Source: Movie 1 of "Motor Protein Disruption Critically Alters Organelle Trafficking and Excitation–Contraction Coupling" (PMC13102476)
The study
The authors knock down kinesin motor proteins by RNAi in the motor neurons of Drosophila larvae, and test the effects on transport of neuropeptide-containing dense core vesicles in axons, and on the neuromuscular junction, muscle force and crawling.

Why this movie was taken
It is the control recording, with no kinesin knockdown (OK6-Gal4>UAS-dilp2-GFP). The motor neuron driver OK6-Gal4 expresses the neuropeptide Dilp2 tagged with GFP (green), which marks dense core vesicles. Wandering third-instar larvae were opened, pinned flat in saline and imaged live with a 60x water objective; the field should be segmental nerve branches, which carry motor axons from the ventral nerve cord to the body-wall muscles. Single panel, one colour. The paper gives 4 Hz (confocal) or 10 Hz (widefield fluorescence) for such recordings; which applies here is not stated, and no clock is printed. The caption calls it real-time. Which end is nearer the cell bodies is not marked. Scale bar 11 µm.

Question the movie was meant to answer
How do the labelled vesicles behave over time in the nerves of control larvae?

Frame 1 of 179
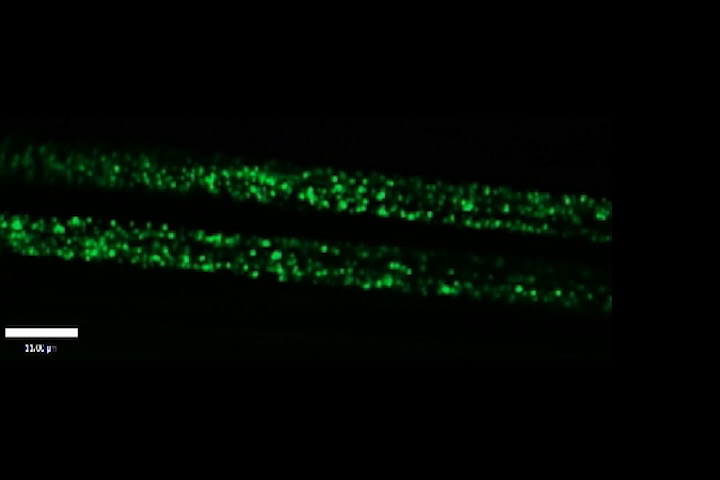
Motor neurons in this larva are carrying neuropeptide along two neighbouring nerve branches, each probably a bundle of several motor axons wrapped in unlabelled glia. Dilp2-GFP serves here as a cargo tag. In other work, dense core vesicles bud from the Golgi in cell bodies of the ventral nerve cord, and kinesins, chiefly the kinesin-3 Unc-104 with a contribution from kinesin-1, haul them along plus-end-out microtubules toward the neuromuscular junction. Dynein brings vesicles back, so that they circulate through the terminals. This control recording sets the normal pattern of movement and pausing against which kinesin loss will be judged.

At this moment the axons are well stocked: Dilp2-GFP sits in many discrete puncta along the full visible length of both nerves, with little diffuse signal between them, as expected of peptide packaged in vesicles. Some puncta line up in rows along the nerve, consistent with individual axons or microtubule tracks. Dense core vesicles are far smaller than these roughly micrometre-wide spots, so blur sets the apparent size, and the brightest are probably several vesicles overlapping or clustered. A single frame cannot separate moving from paused vesicles, and without a marked cell-body end, outward and return travel cannot yet be assigned.

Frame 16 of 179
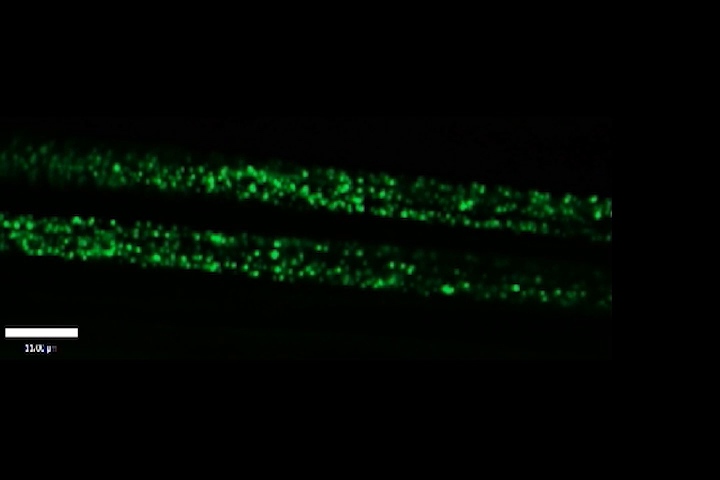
The motor axons are already running vesicles in both directions past others that hold their place. Along the upper side of the lower nerve, one bright Dilp2-GFP punctum travels about 1.7 µm toward the sparsely filled end, while another in the same row moves about 0.9 µm the opposite way. Of the spots that can be followed in the two nerves, about a third are nearly stationary, about a third move toward that sparsely filled end, and about a fifth move back. The stationary spots show no shared shift, so the tissue is not drifting.

The file shows each recorded image two or three times, so this interval holds only six image steps: 0.6 s at 10 Hz or 1.5 s at 4 Hz. The longer run is then about 1.1 µm/s (4 Hz) or 2.8 µm/s (10 Hz). Undriven diffusion would not carry a vesicle so steadily along the nerve, so motors on microtubules are probably responsible. The stationary spots are probably paused or clustered vesicles. Crowding still makes many identities uncertain, and which direction is outward is not marked.

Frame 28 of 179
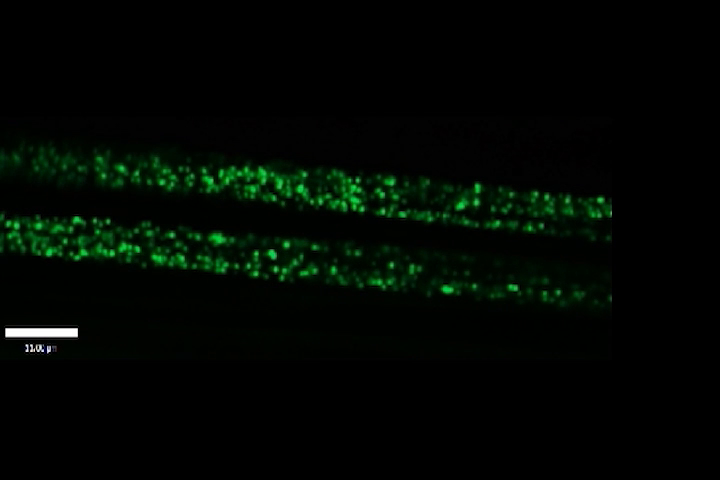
The motor axons are moving vesicles in both directions at once, side by side within the same nerve. Along one edge of the lower nerve, a bright stationary punctum serves as a landmark. One neighbour moves about 0.5 µm away from it, while another approaches by about 0.7 µm, so tissue drift cannot explain both. Nearby, a bright punctum travels roughly 1.4 µm while the one beside it stays fixed. The interval holds five new images, so that is about 1.1 µm/s at 4 Hz or 2.8 µm/s at 10 Hz, fast and directed enough to indicate motor-driven transport.

These opposed runs probably reflect kinesin and dynein working on uniformly polarised microtubules, though which direction is outward remains unknown. A nearly continuous bright stretch along the lower edge of the same nerve also breaks into separate puncta, suggesting that at least some bright patches are chance overlaps of moving vesicles. Fixed puncta remain among the movers, so the stationary population is probably held locally, without blocking traffic.

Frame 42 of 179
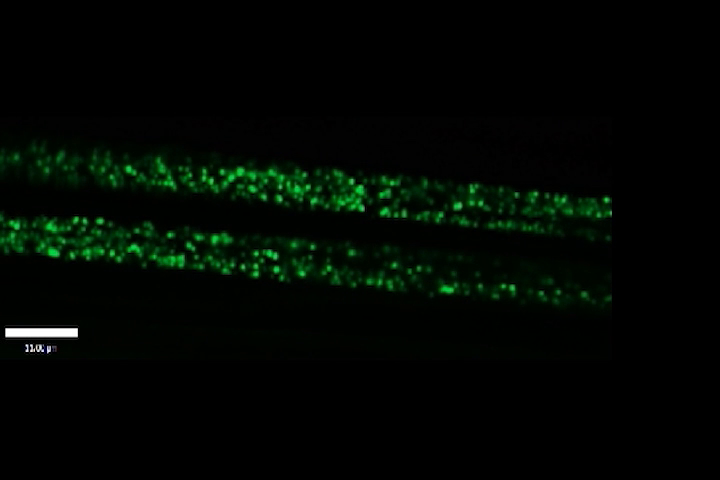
The motor axons are continuously reshuffling their vesicles, and bright spots form and come apart as vesicles meet and separate. Along the upper edge of the lower nerve, two Dilp2-GFP puncta about 2 µm apart close steadily until they blur into one. The farther one covers roughly 1.2 µm and its partner about 0.6 µm in the opposite direction. At about 0.8 µm/s (4 Hz) or 2 µm/s (10 Hz) for the faster one, opposing motors are probably at work, though overlap of vesicles in separate axons would look the same as a meeting in one.

The reverse happens beside them, where a bright clump resolves into two puncta, and midway along the same nerve, where one of the brightest spots splits into a short row. This strengthens the view that many bright spots are temporary groups or overlaps. Not all dissolve, as the brightest landmark farther along that nerve holds its place, so a paused or captured population persists amid the traffic.

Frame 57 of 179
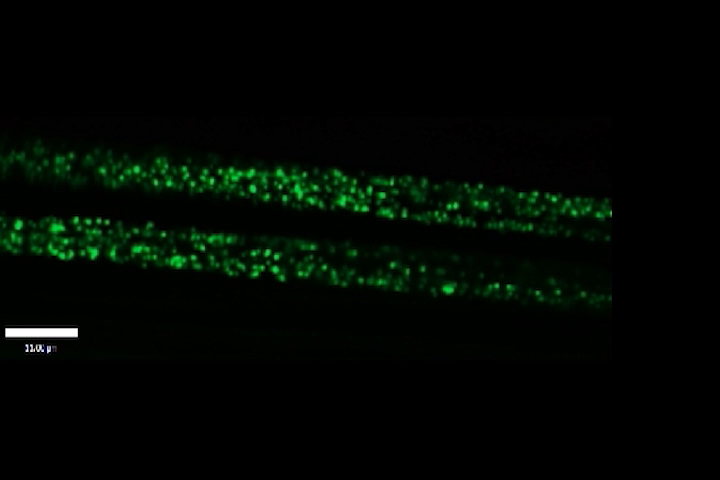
The axons' vesicles come through shared spots and run on independently. On the upper edge of the lower nerve, the two Dilp2-GFP puncta that met in the last interval come apart midway through this one. One stays almost in place, while the other moves away by about 1 µm, toward the nerve's more sparsely filled end, at roughly 1 µm/s (4 Hz) or 2.5 µm/s (10 Hz). One leaves on the far side of the meeting point and in the direction in which one of them arrived, so the two probably passed each other, either on separate tracks or in different axons.

A larger clump nearby creeps about 0.6 µm the same way, at less than half that pace, while the punctum beside it stays fixed, so tissue drift cannot account for this. Its advance is slow but steady. Along the lower edge, one elongated clump loosens into a chain as neighbouring puncta gather into a brighter group.

The brightest landmark farther along this nerve still holds, so at least one group persists longer than these exchanges, probably captured or stalled.

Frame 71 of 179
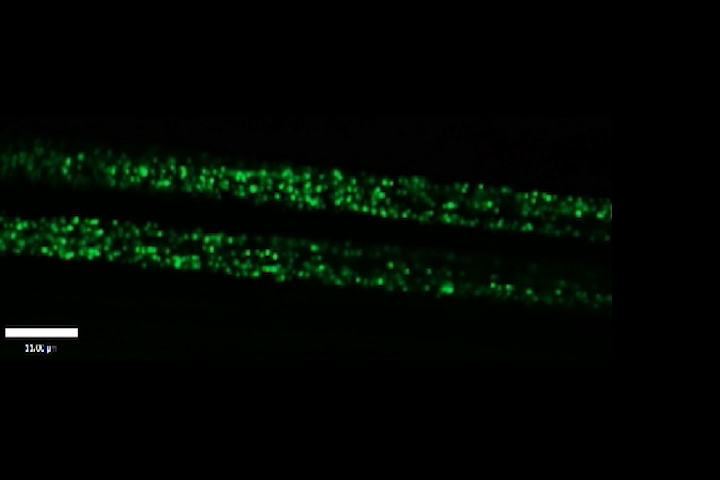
Both nerves now show the same pattern: the axons hold some vesicle groups in place while others disperse or gather. In the upper nerve, one large round Dilp2-GFP punctum stays fixed while an elongated bright clump about 7 µm away loosens into a chain of smaller spots. Near the densely filled end of the lower nerve, another bright clump breaks up, so many bright patches are transient.

Farther along the lower nerve, a punctum leaves its row steadily, covering about 0.9 µm toward the densely filled end at roughly 0.6 µm/s (4 Hz) or 1.5 µm/s (10 Hz), while two row-mates barely move. This run opposes the departure seen in the last interval, adding to the evidence for two-way transport. Just below it, separate puncta close up into a nearly continuous bar beside a stationary spot. They may be pausing together in one axon, or only overlapping.

The brightest landmark still persists, probably as a captured or stalled group.

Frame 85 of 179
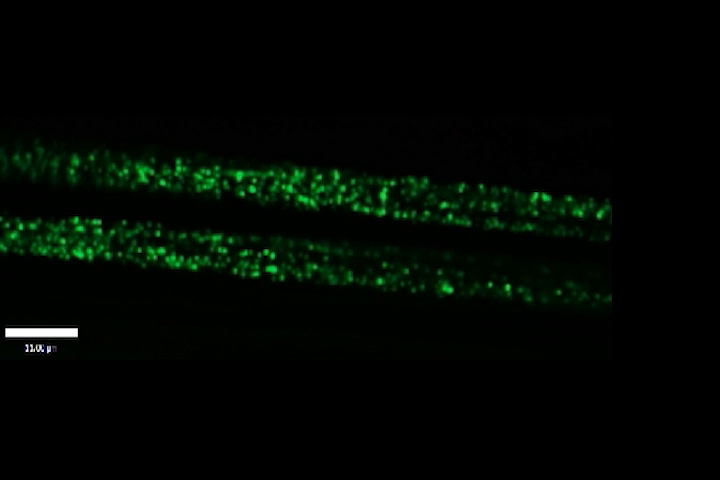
Motor neurons keep shuttling vesicles past paused ones. In the upper nerve, the large round Dilp2-GFP punctum stays exactly where it was, lengthening only briefly, while the bright group next to it, about 2 µm away toward the nerve's outer edge, tightens from a pair of spots into one. Farther along, puncta line up into a bright bar about 3 µm long, lying across the nerve. Axonal microtubules run lengthwise, and a moving punctum is just then passing between stationary ones at this level, so the bar probably stacks vesicles in neighbouring axons rather than forming one cargo.

In the lower nerve, a compact row of puncta opens up: its rear member stays nearly in place while the front advances about 1.5 µm toward the sparsely filled end. That is roughly 1 µm/s (4 Hz) or 2.5 µm/s (10 Hz), consistent with a motor-driven run. A punctum beside the row barely moves, so drift cannot explain it. The brightest landmark still holds.

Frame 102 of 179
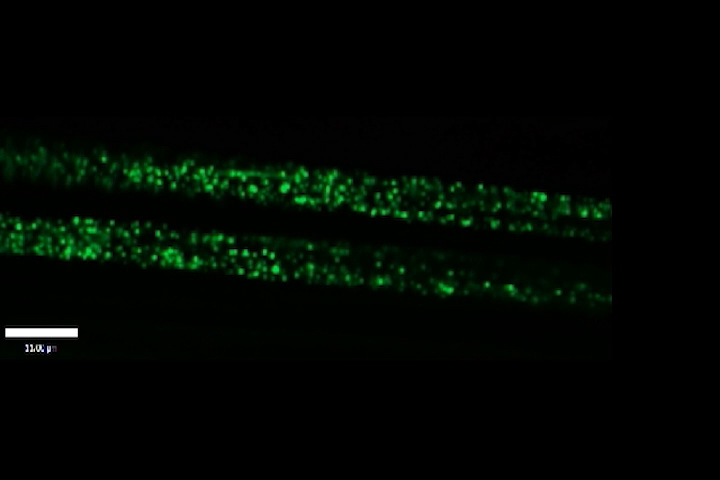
The motor axons carry single vesicle spots at a fairly steady pace past others that do not move at all. Along the upper edge of the lower nerve's densely filled end, one Dilp2-GFP punctum leaves its row and advances about 1.8 µm toward the sparsely filled end, roughly 1 µm/s (4 Hz) or 2.6 µm/s (10 Hz). The punctum at the rear of the row stays fixed, as do two others nearby, so the run is probably motor-driven.

On the lower edge, two vesicle clumps close into one patch: the rear clump supplies most of the movement, while the front one shifts slightly back. They may be pausing together, or overlapping in different axons.

In the upper nerve, the bar that lay across the nerve comes apart within the first half of the interval, and another bright clump separates into puncta. This supports reading the bar as a chance alignment of vesicles in neighbouring axons. The landmark group still holds.

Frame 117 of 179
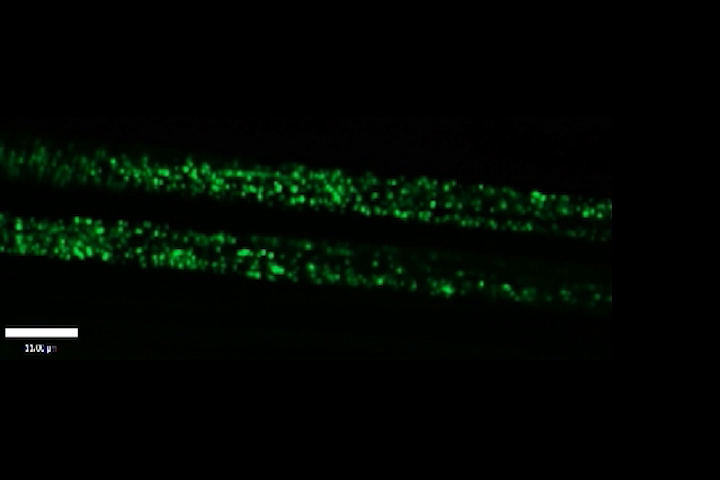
The axons break up vesicle groups in one nerve while adding to them in the other. In the upper nerve, the large round Dilp2-GFP punctum loosens into several smaller puncta, though its core keeps its place. A second large spot stretches, narrows and shifts about 1 µm toward the densely filled end (roughly 0.7 µm/s at 4 Hz, 1.7 µm/s at 10 Hz). The first is probably a paused group losing some members, the second a moving group or overlap.

In the lower nerve, a bright close-set group ends a long run: it has come about 14 µm along one file at a nearly constant pace (about 1.2 µm/s at 4 Hz, 2.9 µm/s at 10 Hz), and now joins a stationary spot in a short bar while the two puncta ahead stay fixed. So steady motor-driven runs can be much longer than any one interval shows. Nearby, a fainter punctum closes on a bright stationary one, leaving a single elongated spot. Vesicles may be collecting at pause sites, although overlap between axons would look similar.

The landmark group farther along holds its place, but a faint member leaves it toward the densely filled end, covering about 1 µm, so the group exchanges cargo with the traffic.

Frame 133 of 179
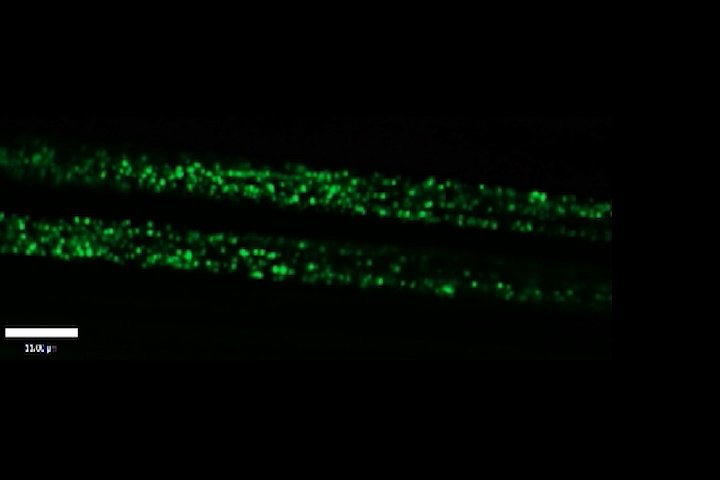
The motor axons pass vesicles from one stopping place to the next, and the short bar that formed last interval in the lower nerve now comes apart. Its rear Dilp2-GFP punctum stays put while the other advances steadily by about 1 µm toward the sparsely filled end, roughly 0.6 µm/s (4 Hz) or 1.4 µm/s (10 Hz), and closes up on the next punctum. Both outer members of the row hold still, so this is probably motor-driven. Nearby, a member separates from a large stationary group that itself stays, whereas the spot on the lower edge that received a fainter arrival remains elongated. If vesicles do collect at such sites, some stays are brief and others longer.

The upper nerve carries opposed traffic. One bright punctum runs about 2 µm in that same direction, past neighbours that stay fixed, while a stretched group farther along shifts about 1.2 µm the other way, slowly at first and faster late on. The late speed-up may mean a paused group re-engaging its motors, or members leaving separately. The landmark group in the lower nerve still holds.

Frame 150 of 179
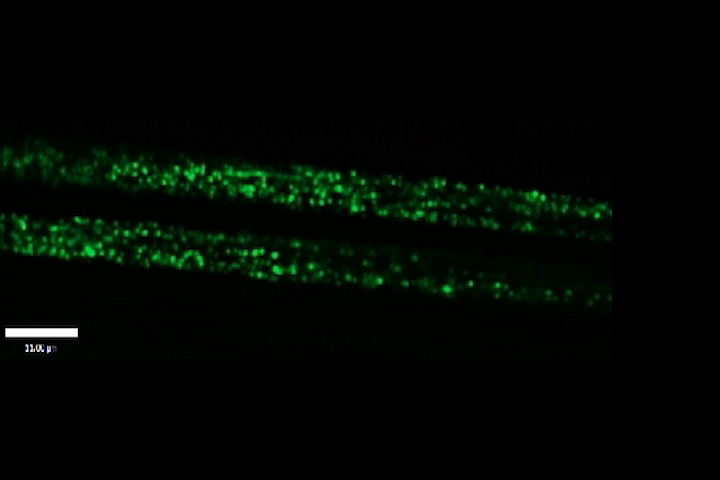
The motor axons run vesicles in opposite directions along what looks like the same file. Near the upper edge of the lower nerve's densely filled end, two bright Dilp2-GFP puncta each advance about 2 µm toward the sparsely filled end, roughly 1.1 µm/s (4 Hz) or 2.9 µm/s (10 Hz). A punctum ahead of them drifts back about 0.5 µm as the front one closes on it, while the next in line stays fixed. The fixed one rules out drift, so different motors are probably engaged, although neighbouring axons could overlap here.

On the opposite edge, separate puncta close into a continuous patch by mid-interval, then tighten into one bright spot. Farther along, a dense clump opens late into an arch of puncta. The arch spans part of the nerve's width, so its members probably lie in several axons.

In the upper nerve, groups also stretch and regroup. The landmark group still holds, probably stalled or captured.

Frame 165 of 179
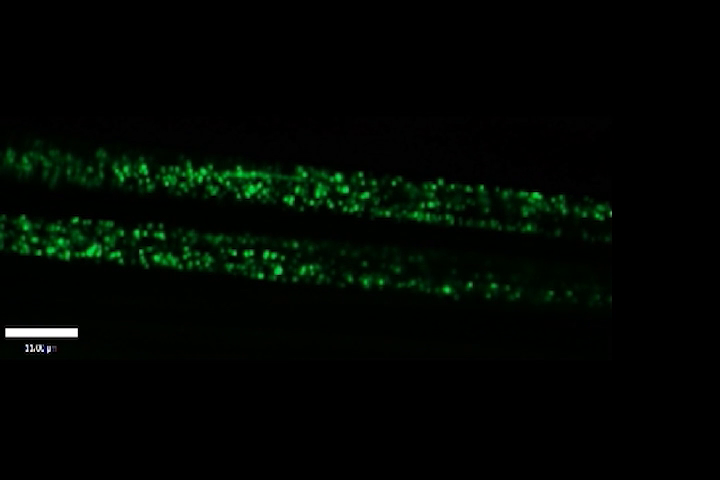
The motor axons send neighbouring vesicles opposite ways from almost the same spot. In a row midway along the lower nerve, two adjacent bright Dilp2-GFP puncta part: one backs up about 0.8 µm toward the densely filled end, while the other advances about 0.6 µm. From mid-interval, the row's front punctum sheds a fainter member, which ends about 1.4 µm ahead of the part that stays. That part and another row-mate barely move, excluding drift. Opposing motors probably drive these separations, and the fainter one may be a vesicle leaving a paused group, or overlap resolving between axons.

The arch of puncta loses its shape by mid-interval, supporting a chance alignment. In the upper nerve, a short row gathers into a compact clump by mid-interval and then holds, perhaps pausing together. A thin continuous strand along that nerve persists, probably one axon with crowded or diffuse cargo. The lower nerve's landmark group still holds.

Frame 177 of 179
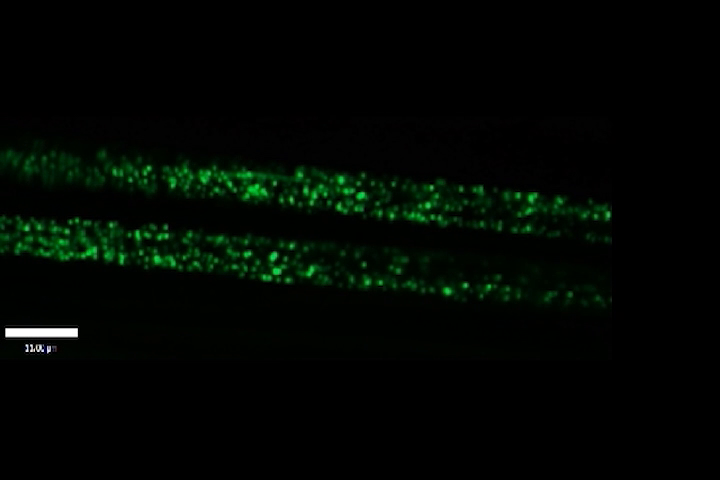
The axons again bring vesicles together in one nerve and separate them in the other. In the row midway along the lower nerve, two bright Dilp2-GFP puncta about 1 µm apart merge early, the rear one advancing about 0.8 µm while the front one slips back slightly. The rear one has been advancing along this row at about 1 µm/s (4 Hz) or 2.4 µm/s (10 Hz), so a motor probably drives it. The merged spot then holds almost still, suggesting a shared pause, though overlap between axons would look similar. A large bright punctum beside it barely moves, excluding drift.

In the upper nerve, a compact group resolves into two: one stays while the other backs off toward the densely filled end, leaving them about 1.4 µm apart. The thin strand and the landmark group persist.

This control recording thus shows two-way, stop-and-go traffic around a few long-lasting stationary groups. The two directions are unequal: in both nerves about two to three times as many vesicle spots travel toward the sparsely filled end as back, and they travel faster. Control axons in other work carry a moderate excess of outward traffic (PMC12772503), so that end is probably the muscle side, but the cell-body end is unmarked.

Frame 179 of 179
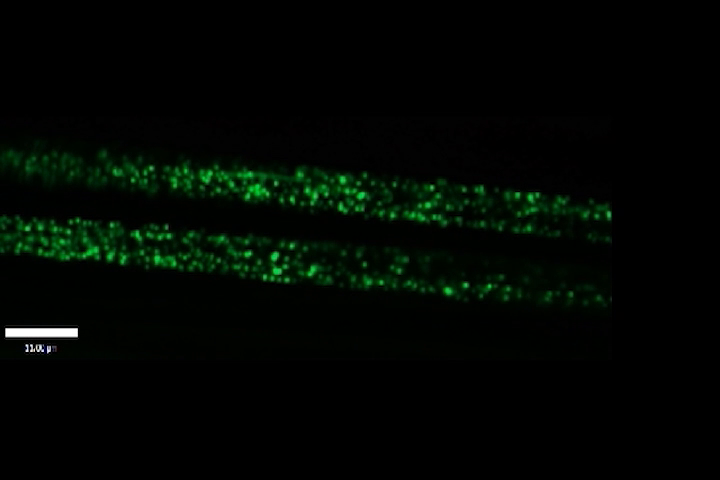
The motor axons keep their stop-and-go traffic to the end of the recording, and even the single new image here, 0.1 s (10 Hz) or 0.25 s (4 Hz) after the last, separates one pair of vesicle spots. On the lower edge of the lower nerve, two touching Dilp2-GFP puncta move apart: the rear one stays in place while the front one advances about 0.4 µm toward the sparsely filled end. They belong to a different file from the spot that merged in the last interval, which is still a single spot. The large bright punctum beside them and the next row-mate hold still, so tissue drift is not the cause. A motor probably drives the step, though one image step is too little for a reliable speed.

Most other puncta barely shift. The dense clump in the upper nerve loosens slightly, within frame-to-frame flicker. It sits where the large round punctum stood, so this site has held cargo throughout. The lower nerve's landmark site has also persisted, though dimmer than at the start. Some cargo is probably captured or stalled even in control axons.

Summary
Motor neurons package Dilp2-GFP into dense core vesicles and carry them along axonal microtubules. In other work, kinesins move them outward and dynein returns them, so that they circulate (PMC12772503). The 179 frames repeat only 75 distinct images, so the recording lasts about 7.4 s (10 Hz) or 18.5 s (4 Hz). Both nerves stay well stocked. From the first images, vesicle spots run both ways past stationary ones: about a third are nearly still at any time, about a third move toward the lower nerve's sparsely filled end and about a fifth move back. Runs toward that end are faster, typically 0.7 µm/s (4 Hz) or 1.8 µm/s (10 Hz), against 0.5 or 1.3 µm/s the other way; the quickest tenth exceed about 1.1 or 2.7 µm/s. Many runs are long: one spot covers about 16 µm during the whole recording, and a bright group travels about 14 µm before reaching a stationary spot around frame 112 (4.6 or 11.5 s). Where spots meet, bright clumps form and come apart. Several sites in each nerve hold cargo throughout. The traffic is probably motor-driven, but crowding makes some identities uncertain.

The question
In control nerves, labelled vesicles move in both directions in long, fairly steady runs, with pauses and temporary gatherings, while a subset stays put. The movie answers this well for behaviour. Frames 1–28 and 85–102 best show movers beside fixed neighbours, which excludes whole-tissue drift. Frames 133–165 show opposed movement, and frames 1, 42, 102, 150 and 179 show the persistent sites. About two to three times as many spots pass toward the sparsely filled end as back, in both nerves. This, with the higher speed, suggests that end is outward, since control axons elsewhere carry a moderate excess of outward vesicles (PMC12772503); the cell-body end is unmarked, so this is an inference. Absolute speeds depend on the unstated frame rate. The fractions count spots that could be followed, not single vesicles. A control alone cannot show which kinesin drives the movement.

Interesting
1. Several sites outlast the exchanges around them, and their contents change. The lower nerve's landmark dims by about 37% while its nerve dims by about 21%, and a faint member leaves it around frames 102–117. The upper nerve's round punctum loosens near frame 117 and becomes a larger clump as a spot moving the opposite way reaches it. They may be capture sites, stalls at microtubule ends, or overlaps. I am confident that the sites persist and fairly confident that cargo comes and goes. Photobleaching a site would measure turnover, and labelling microtubule ends or mitochondria would test what holds it.

2. In the sparsely filled half of the lower nerve, a spot runs about 2 µm outward or inward (unknown) until about frame 21, pauses, then a similar spot runs about 5 µm back by frame 95. It may be a reversal, although dense core vesicles are reported to reverse only at the distal terminals and the proximal axon (PMC12772503), or a different vesicle may leave as one arrives. Confidence in a reversal is low to moderate. Photoactivating single vesicles would tell.

3. A thin continuous strand lies along the upper nerve from about frame 71 to the end but is not distinct in frame 1. It may be one axon with crowded or diffuse peptide, or one that came into focus. Confidence is low. Single-axon labelling, a membrane marker and z-stacks would test this.

